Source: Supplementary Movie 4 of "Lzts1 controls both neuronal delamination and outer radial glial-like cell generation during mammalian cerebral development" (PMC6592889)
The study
The authors raise or remove Lzts1, a protein associated with microtubule components, in the developing mouse cerebrum, and test how this affects the behaviour of neural progenitors and newly differentiating cells, including whether they stay at or leave the apical surface.

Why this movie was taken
It is the control for films of Lzts1-overexpressing cells. It follows an apical radial glia-like cell, an elongated progenitor with a process reaching the apical surface, without added Lzts1. Embryos were electroporated at E12; brain slices were cultured 8-24 h later and imaged by confocal microscopy. Control plasmids encode membrane-targeted Lyn-EGFP (cell outline) and H2B-mRFP (chromatin), with low-dose Cre for sparse labelling. The frames are a single greyscale panel, probably the EGFP signal. Cyan dots near the bottom of the first frame are not explained; they probably mark the apical surface. The printed clock runs from 00:00 to 05:30, apparently hours:minutes. Scale bar 50 µm.

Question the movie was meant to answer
How do the cell body and processes of a control cell behave over time, and does the cell divide, and if so where?

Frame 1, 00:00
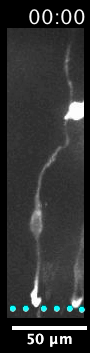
This is an apical radial glia-like progenitor in the embryonic cerebral wall, a bipolar cell whose apical process ends in an endfoot at the ventricular surface while its basal process runs toward the pia. In other work, such endfeet are held to their neighbours by adherens junctions and carry the centrosome and primary cilium. The nucleus travels between them in step with the cell cycle: it replicates DNA basally, descends in G2 using microtubule motors and actomyosin, and usually divides at the apical surface. Differentiating cells dismantle that attachment and leave. Lzts1 is being tested as a regulator of this choice, so this cell supplies the baseline without added Lzts1.

At the start the cell is attached and not in mitosis. Its soma is a slender spindle, not rounded, about 55-60 µm from the dotted line that probably marks the apical surface. A thin apical process joins it to a swollen endfoot, bright probably because membrane carrying Lyn-EGFP is concentrated there. The basal process winds more than 100 µm beyond the soma, past an intensely labelled cell of unknown identity. A neighbour's endfoot sits at the same level. One frame cannot tell whether the nucleus is ascending, pausing or about to descend.

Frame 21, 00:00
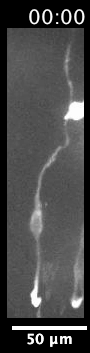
The progenitor has done nothing new: the clock still reads 00:00, and the soma, both processes and the endfoot match the previous frame, so this is the same moment with the dots removed. The slightly brighter tissue is a display change, not a rise in Lyn-EGFP.

With the dots gone, the apical ends are easier to see. The tracked cell's endfoot and its neighbour's both end at nearly the same level, which supports reading the dotted line as the ventricular surface, where adherens junctions would hold the endfeet in register. The neighbour's endfoot is notched, with two short arms pointing basally; it may be one broad endfoot or two adjoining processes. A faint strand continues past the tracked endfoot, possibly from a cell at another depth, so the surface may not be perfectly edge-on in this slice. The direction of nuclear movement is still unknown.

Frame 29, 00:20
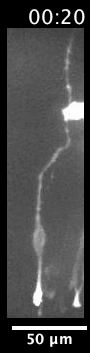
The progenitor is moving its cell body toward the ventricle, which settles the direction left open earlier. Over 20 minutes the soma advances about 10 µm, to roughly 45 µm from the endfoot tip, and most of this comes in the second half. Its endfoot and the bend in its basal process barely shift, so the soma is travelling inside an anchored cell, not being carried by tissue drift. The apical process shortens between soma and endfoot, while the basal process lengthens behind it, becoming thinner and beaded near the soma.

This probably reflects G2 interkinetic nuclear migration, with dynein pulling the nucleus toward the apical centrosome and perhaps actomyosin pushing from behind. Neither cell-cycle phase nor motors are visible, and crowding by unlabelled neighbours could contribute. The soma remains a spindle, with no mitotic rounding.

The endfoot loses its side lobe and becomes a smooth taper, and the neighbour's loses its notch, so both are remodelling without detaching. The neighbour's notch was therefore a transient shape, although two faint strands still converge on it.

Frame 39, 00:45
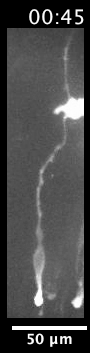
The progenitor carries its soma further toward the ventricle, then pauses. The soma covers about 13 µm by 00:35, nearly 1 µm/min, then holds through 00:45 about 30 µm from the endfoot tip. The endfoot remains at the surface and the basal process is retained, so the cell keeps both attachments. This burst and stall suits intermittent motor-driven nuclear migration, probably in G2, although crowding near the surface could also slow the nucleus.

As the soma slows, it stays spindle-shaped, trailing a swollen cytoplasmic taper into the beaded basal process, while the apical process becomes a short, broad neck. Cytoplasm is probably redistributing around the nucleus. Without rounding, there is no sign of mitosis yet.

The neighbour's endfoot puts out a side lobe and then becomes broader and blunter, showing continued remodelling at the surface. The intensely labelled cell repeatedly changes its short protrusions and ends with a stubby one; its identity remains unknown.

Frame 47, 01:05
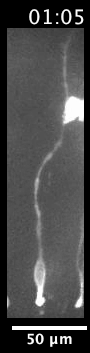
The progenitor resumes its nuclear descent after the pause. The soma moves about 9 µm closer to the surface, leaving its centre roughly 22 µm from the endfoot tip, mostly in two steps, at the start and in the last five minutes, with little movement between. The endfoot stays in place with a small new shoulder, and the basal process still reaches past the intensely labelled cell. Repeated advances and stalls fit intermittent motor pulling or resistance from crowded neighbours; the movie cannot separate these.

The soma becomes a more compact oval, with Lyn-EGFP outlining a dimmer interior that is probably the nucleus. The trailing swelling drains into the soma or process, while the basal process loses its small side spurs and its sharper bend relaxes, perhaps under tension from the descending soma. The cell is still elongated, so mitotic rounding has not begun.

Beside the endfoot, a faint cup-shaped profile fades, probably another cell's apical end leaving the focal plane.

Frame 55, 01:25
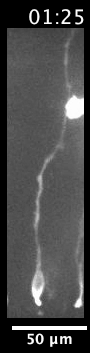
The progenitor brings its nucleus almost to the ventricular surface, then slows. The dim interior, probably the nucleus, moves about 6-7 µm apically by 01:20 and makes no clear further progress by 01:25, leaving the soma centre roughly 14-15 µm from an endfoot tip that stays anchored. The apical process is taken up into the lower soma, so Lyn-EGFP-rich membrane and cytoplasm now pack the short space between nucleus and endfoot. That packed material, or the narrow apical domain, may be what slows the nucleus.

The soma widens slightly into a teardrop but has not rounded for mitosis. By 01:25 a narrow waist separates it from a small, tilted endfoot that has lost its shoulder, showing remodelling without detachment.

The basal process persists: it regains a side spur, and its swellings change as its smooth curve becomes kinked, which weakens the earlier idea of steady tension from the soma. The intensely labelled cell puts out brief protrusions, then rounds up.

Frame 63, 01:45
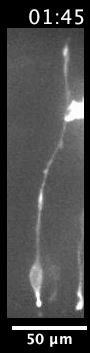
The progenitor stops descending and its soma shifts slightly back from the surface. It stays near its deepest position through 01:35; by 01:45 its centre lies about 20 µm from a still-anchored endfoot, 4-5 µm farther than before. The Lyn-EGFP-rich material packed beneath the nucleus thins out, a narrow apical neck reappears, and the soma becomes broader, paler and more uniform. Cytoplasm has probably redistributed. The fading of the dim interior could reflect preparation for mitosis or a focal change; there is no full rounding yet, and the small reversal does not show that the cell skipped division.

The basal process straightens, and its swellings rearrange into a bright varicosity. Far from the soma, its visible end becomes a bulb that moves a few micrometres toward the cell, with only a faint trace beyond. The process may be retracting, or thinning beyond detection, as basal fibres do around mitosis in other studies.

Beside the soma, a faint oval with an apical strand emerges, probably another cell at a different depth.

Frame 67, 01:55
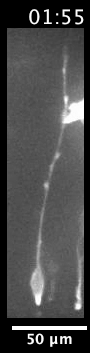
The progenitor holds its soma still until 01:50, then moves it back toward the ventricle. By 01:55 its centre lies about 15 µm from the endfoot tip, recovering the 4-5 µm lost earlier, so that reversal was only a brief recoil. The narrow apical neck is absorbed into a short, broad wedge rich in Lyn-EGFP. The endfoot stays anchored, and the soma, slightly wider but still tapered, has not rounded for mitosis.

Material is also moving down the basal process. The bright varicosity travels about 10 µm toward the soma in five minutes, then disperses or merges into it, while a smaller bead follows at about 1 µm/min. This probably reflects cytoplasm and membrane flowing toward the soma, by transport or by squeezing of the process, and might supply volume for later rounding.

The distal bulb likewise shifts somaward and fades, yet a faint strand persists beyond it. It was therefore more likely a travelling swelling than a retracting tip, which weakens the earlier retraction idea.

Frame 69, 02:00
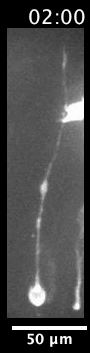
The progenitor rounds up at the ventricular surface, probably entering mitosis. In five minutes its teardrop soma and apical wedge merge into one compact body, which shortens from about 25 to 15 µm and widens from about 9 to 11 µm. Its centre drops to roughly 7 µm from an apical edge that hardly moves, so the cell rounds against its existing attachment. In other cells, mitotic rounding combines cortical actomyosin tension with osmotic swelling. Lyn-EGFP is now intense around a slightly dimmer centre, probably because membrane once spread along the wedge and neck is gathered at the cortex, although a focus change could add to this. The dimmer centre may hold the nucleus or condensing chromosomes, but chromatin itself is not resolved, so the mitotic phase is unknown.

The basal process is kept as a thinner strand still reaching past the intensely labelled cell, as in radial glia that keep their fibre through division. A large swelling and a smaller bead now lie along it. If they are the pair seen five minutes earlier, each has moved 22-23 µm somaward, and this matching shift favours flow toward the soma over new formation, though it does not prove it.

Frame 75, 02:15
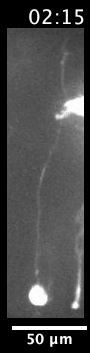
The progenitor takes basal-process material into its soma and completes its rounding at the ventricular surface. By 02:05 the large swelling and bead along the process are gone and a swelling abuts the soma. By 02:10 it has merged, making the cell a teardrop, and by 02:15 the soma is nearly round. This strengthens the case for flow toward the soma, although five-minute sampling cannot show whether that swelling is one of the earlier two, which would have covered some 35-60 µm.

The soma widens from about 11 to 12-13 µm, probably through added cytoplasm and mitotic swelling, though saturated Lyn-EGFP could exaggerate this. Its apical edge stays at the surface. With no furrow or second cell visible, it has not divided, and chromatin remains hidden.

The basal process becomes a fainter, thinner thread, but can still be traced beyond the intensely labelled cell, so it is emptied rather than withdrawn. That cell extends a blunt protrusion a few micrometres across the fibre's path; contact cannot be judged.

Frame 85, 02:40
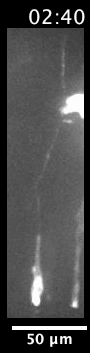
The progenitor leaves its rounded state and has probably divided at the ventricular surface. From 02:15 to 02:25 the round soma narrows, lengthens and pushes a lobe out on its basal side. By 02:30 a shallow waist separates two lobes stacked apicobasally, which suggests cytokinesis. Saturated Lyn-EGFP hides any membrane between them and chromatin is unresolved, so two daughters, perhaps overlapping in depth, are likely but unproven; one cell re-elongating would look similar. The cleavage angle cannot be read.

From 02:30 the lobed body stretches rapidly from about 18 to 26 µm and thins to about 7 µm, as expected when cortical tension relaxes after mitosis. Its apical tip stays at the surface, so at least one product appears attached.

The basal fibre fades near the soma but remains traceable, then its first 20 µm brightens and thickens by 02:40. Cytoplasm and membrane are probably flowing back along the inherited fibre, reversing the pre-mitotic inflow. In human radial glia the thinned fibre re-expands just after cytokinesis (PMC5290330), so this timing supports division.

A faint strand stands beside the rounded body, where the neighbour's apical strand lay before rounding. A small bright spot at its foot at 02:30 could belong to either cell.

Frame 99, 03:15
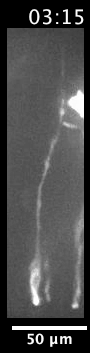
The progenitor has probably become two daughters stacked along one radial line, beginning to rebuild a radial glia-like outline. From about 02:50 the body shows two swellings with a slight narrowing between them. The lower holds a dim interior, probably a re-formed nucleus, which moves from about 12 to 17 µm from the anchored apical tip. The upper is paler, lies at the base of the fibre and rises from about 22 to 27 µm. It could instead be cytoplasm re-entering the fibre of one undivided cell; chromatin is not visible. Beneath them the apical lobe thins into a Lyn-EGFP-rich process too narrow to hold a nucleus.

The basal fibre refills from the soma outward: its bright front advances at 4-5 µm/min until 02:50, then slows toward the intensely labelled cell. This supports returning cytoplasm and membrane rather than growth of a new fibre, since a faint thread was already there. Beyond that cell the thread is fading.

A side lobe at the apical end between 02:50 and 02:55 reaches toward a slender profile beside the cell. A faint strand already stood there before and during rounding, so the profile is more likely a neighbour than a new sister, although the lobe could come from a sister pressed against it.

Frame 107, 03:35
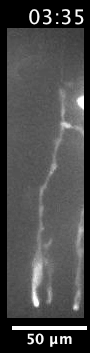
The fibre-bearing upper part of the stacked pair keeps ascending while the lower part lags. The pale upper swelling at the fibre base rises from about 27 to 31 µm from the still-anchored endfoot. The dim interior of the lower swelling stays near 16-18 µm until 03:25, then loses contrast. This fits two daughters in early G1, the one with the fibre ahead, although cytoplasm gathering at the fibre base of one cell would look similar. The apical process beneath lengthens and remains rich in Lyn-EGFP.

The basal fibre refills past the intensely labelled cell: a swelling appears over 10 µm farther out by 03:20, and the stretch behind it is continuous by 03:30. The thin thread beyond that swelling is lost from view by 03:30, so the swelling becomes the fibre's visible end; the far thread may have retracted or left the focal plane. The fibre then becomes knobbly and kinked, with a varicosity that hardly moves. The intensely labelled cell reaches toward the fibre at 03:25, then withdraws, while a strand still abuts it.

Beside the soma, the slender profile stays at the surface and its lowest part brightens until about 03:25-03:30. From 03:25 a small hooked strand appears above it; it could be part of that cell, a side branch of the progenitor, or another cell.

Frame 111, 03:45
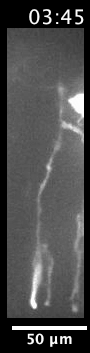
The slender profile beside the progenitor is again visible as one continuous process, about 35-40 µm long, running from the ventricular surface to the hooked strand. At 03:35 the two are separate. By 03:40 the profile's basal end bends toward the progenitor, and by 03:45 it arches over to meet the strand beside the basal end of the soma. The profile was already about this long around 03:00-03:05, and a faint strand stood here before the progenitor rounded, so its return probably reflects focus more than growth. A neighbour is therefore the simplest reading; a sister or a looping branch of the progenitor remains possible, and no nucleus is visible in it.

The progenitor's upper body hardly ascends, staying about 30 µm from the still-anchored endfoot, and narrows into a longer taper. The lower swelling is drawn into the bright apical process and loses its separate outline. The basal fibre smooths, losing small knobs and relaxing its sharp kink, while the varicosity condenses almost in place, so refilling has probably given way to local redistribution.

The intensely labelled cell rounds at 03:40, then pushes a pointed protrusion about 4 µm toward the fibre without reaching it.

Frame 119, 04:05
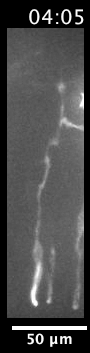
The upper body, probably the daughter that inherited the fibre, continues nuclear ascent. A dim oval, probably the nucleus within a Lyn-EGFP outline, becomes distinct by 03:55 and is centred about 35 µm from the anchored endfoot by 04:05. This extends the slow early-G1 migration, although the phase is inferred. Beneath it a narrowing, about 25-27 µm from the endfoot, marks off a brighter stretch that swells slightly at 17-22 µm. This could be the second daughter stacked below, or simply a cytoplasm-rich apical process.

The slender profile loses its arch toward the progenitor by 03:50-03:55, then straightens, and its visible tip reaches several micrometres farther basally by 04:05. This weakens the looping-branch idea and favours a separate surface-attached cell, more likely the neighbour than a sister. A faint swelling comes and goes along it, but no nucleus is clear.

The basal fibre's varicosity sprouts a brief side spur at 03:50, then shifts about 5 µm basally as a new kink forms beyond it. The intensely labelled cell moves largely out of view, while the strand thins but still abuts the fibre, so the strand may belong to another cell.

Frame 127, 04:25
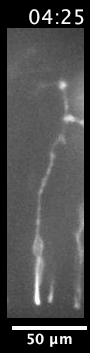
The upper body, probably the fibre-inheriting daughter, keeps ascending slowly. Its oval soma gains about 3 µm, to roughly 38 µm from the endfoot, and becomes more sharply set off from the fibre. The apical process loses its curve but stays anchored.

Below the oval, a second swelling is now distinct: about 6 µm wide, centred 26-27 µm from the endfoot, separated from the oval by a waist, with a dimmer strip tapering along one side of its bright core. Two bodies on one radial line fit a second daughter stacked beneath the first, as daughters stack in the companion films of Lzts1-overexpressing cells. A thickened stretch or fold of the apical process could look similar, and no nucleus is clear, so division stays probable rather than proven. A dark gap separates the strip from the slender profile, which fades from its basal end until only about 15 µm remains at the surface. It has probably left the focal plane or retracted.

The basal fibre straightens and its varicosity thins. Farther out, the distal swelling brightens and a faint side branch appears, longest around 04:15, perhaps exploratory or perhaps another cell's process. The abutting strand swells and thins repeatedly at its junction with the fibre.

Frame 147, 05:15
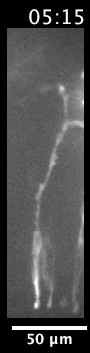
A pale cell body emerges beside the progenitor's apical process, on the line of the slender profile. From 04:40 the profile bends toward the bright apical process. By 04:55 its endfoot continues into a pale, elongated body reaching the progenitor's soma, and by 05:15 faint Lyn-EGFP edges enclose a dimmer interior, perhaps cytoplasm or a nucleus. Because a faint oval with an apical strand occupied this place before the progenitor rounded, this is probably the neighbour's soma coming into view or descending along its own process. A sister that has shifted sideways remains possible: the second swelling stacked under the oval, still clear 23-27 µm from the endfoot until 04:50, loses its outline as the pale body appears.

The upper soma ascends slowly, from about 38 to 42-43 µm from its endfoot, and becomes narrower. Its apical process grows uneven, with a pinch above the endfoot around 04:55-05:05, but stays anchored.

The basal fibre thickens toward the strand junction, suggesting continued membrane or cytoplasmic delivery. The abutting strand loses its bulb and smoothly joins the fibre, so it could be a branch rather than another cell's process.

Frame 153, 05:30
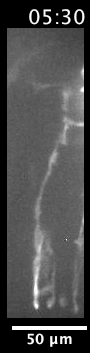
The second, paler cell now looks like a full cell body attached to the ventricular surface beside the progenitor. It widens, and by 05:30 faint Lyn-EGFP edges enclose a dim interior, perhaps a nucleus, in a space about 10 µm wide. A band closes the lower side about 10 µm above the surface, reaching the progenitor's bright apical process; this could be the cell's lower edge or a thin membrane sheet. Its endfoot swells but stays attached. A similar pale oval stood here before the progenitor rounded, so a neighbour in focus is at least as likely as a sister, and this body cannot by itself show that division occurred.

The fibre-inheriting cell's soma ascends another 2-4 µm and tapers smoothly into a thickened fibre base. Farther out, the fibre loses a kink, while its distal bulb disperses and faint branches extend and fork, if they belong to it.

By the end, this control cell has kept its apical attachment throughout and has probably divided at the surface, judged from its rounding there, the refilled fibre and the stacked bodies that followed. Nothing on its line is seen to leave the surface, although a sister has not been identified with certainty.

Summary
A radial glia-like progenitor spans the cerebral wall, anchored at the ventricle by its endfoot, while its nucleus moves between apical and basal positions with the cell cycle. Here the soma begins about 55 µm from the surface and descends in bursts and pauses from the start, reaching about 15 µm by 01:20. It recoils slightly by 01:45, then recovers by 01:55. Swellings move down the basal fibre toward the soma, and the cell rounds against its anchored apical end at 02:00-02:15, probably in mitosis. The fibre thins to a thread but stays traceable. Around 02:20-02:40 the cell elongates again, and from 02:35 the fibre refills from the soma outward; its farthest visible stretch is lost from view by 03:30. From 02:50 two bodies lie stacked along one radial line, probably the daughters. The upper, fibre-bearing one ascends slowly to about 47 µm by 05:30, while the apical process stays attached. A paler profile alongside gradually resembles a cell body, but a similar one stood there before mitosis, so it is probably a neighbour. Descent probably reflects G2 migration driven by motors and actomyosin, and ascent early G1; neither phase nor force was visible. In mouse slices at E12, such descents cover about 45 µm in about 2.5 h, with pauses (PMC11659106), so this cell is typical.

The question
The movie answers most of this. The soma descends while the endfoot stays anchored (00:00, 01:05), rounds at the ventricular surface with a thin basal fibre retained (02:15), then elongates and ascends, still attached (03:45, 05:30). Division is probable and, if so, apical, because that is the only place the cell rounded; the authors' caption also says this cell divided at the apical surface. In the frames the evidence is indirect: a waist at 02:30, fibre refilling just afterwards, as follows cytokinesis in human radial glia (PMC5290330), and two stacked bodies between 02:50 and 04:50 where there had been one. I saw no unambiguous furrow or chromatin separation, and the lower body could be a thickened apical process. Nothing on the cell's line is seen to leave the surface, but three hours is too short to judge fate.

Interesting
1. The basal fibre empties before rounding (01:55-02:15) and refills afterwards (02:35-03:30), initially at 4-5 µm/min. Streaming of contents to the soma and re-expansion are known in human radial glia (PMC5290330). The fibre may act as a reservoir of membrane and cytoplasm for mitotic rounding. I am fairly confident of the redistribution, less so of its function. Photoactivating a cytosolic or membrane marker in the fibre, while measuring cell volume, would test it.

2. Descent stalls, and the soma recoils 4-5 µm just before rounding (01:45-01:55). Motor pulling may be opposed by elastic resistance or crowding near the surface; pauses become more frequent as nuclear density rises in mouse (PMC11659106). I am confident of the movement, not the cause. Inhibiting dynein or myosin, or laser-cutting the apical process, with nuclei and neighbours labelled, would help separate these.

3. After division the fibre-bearing body leads and the lower one lags by 10-15 µm. If both are daughters, inheriting the fibre may speed nuclear ascent, or the daughters may simply queue in a crowded space. Confidence is low, because no second nucleus was resolved. Three-dimensional H2B-mRFP imaging, longer tracking and fate-marker staining would show which body is the sister, and whether their fates differ.

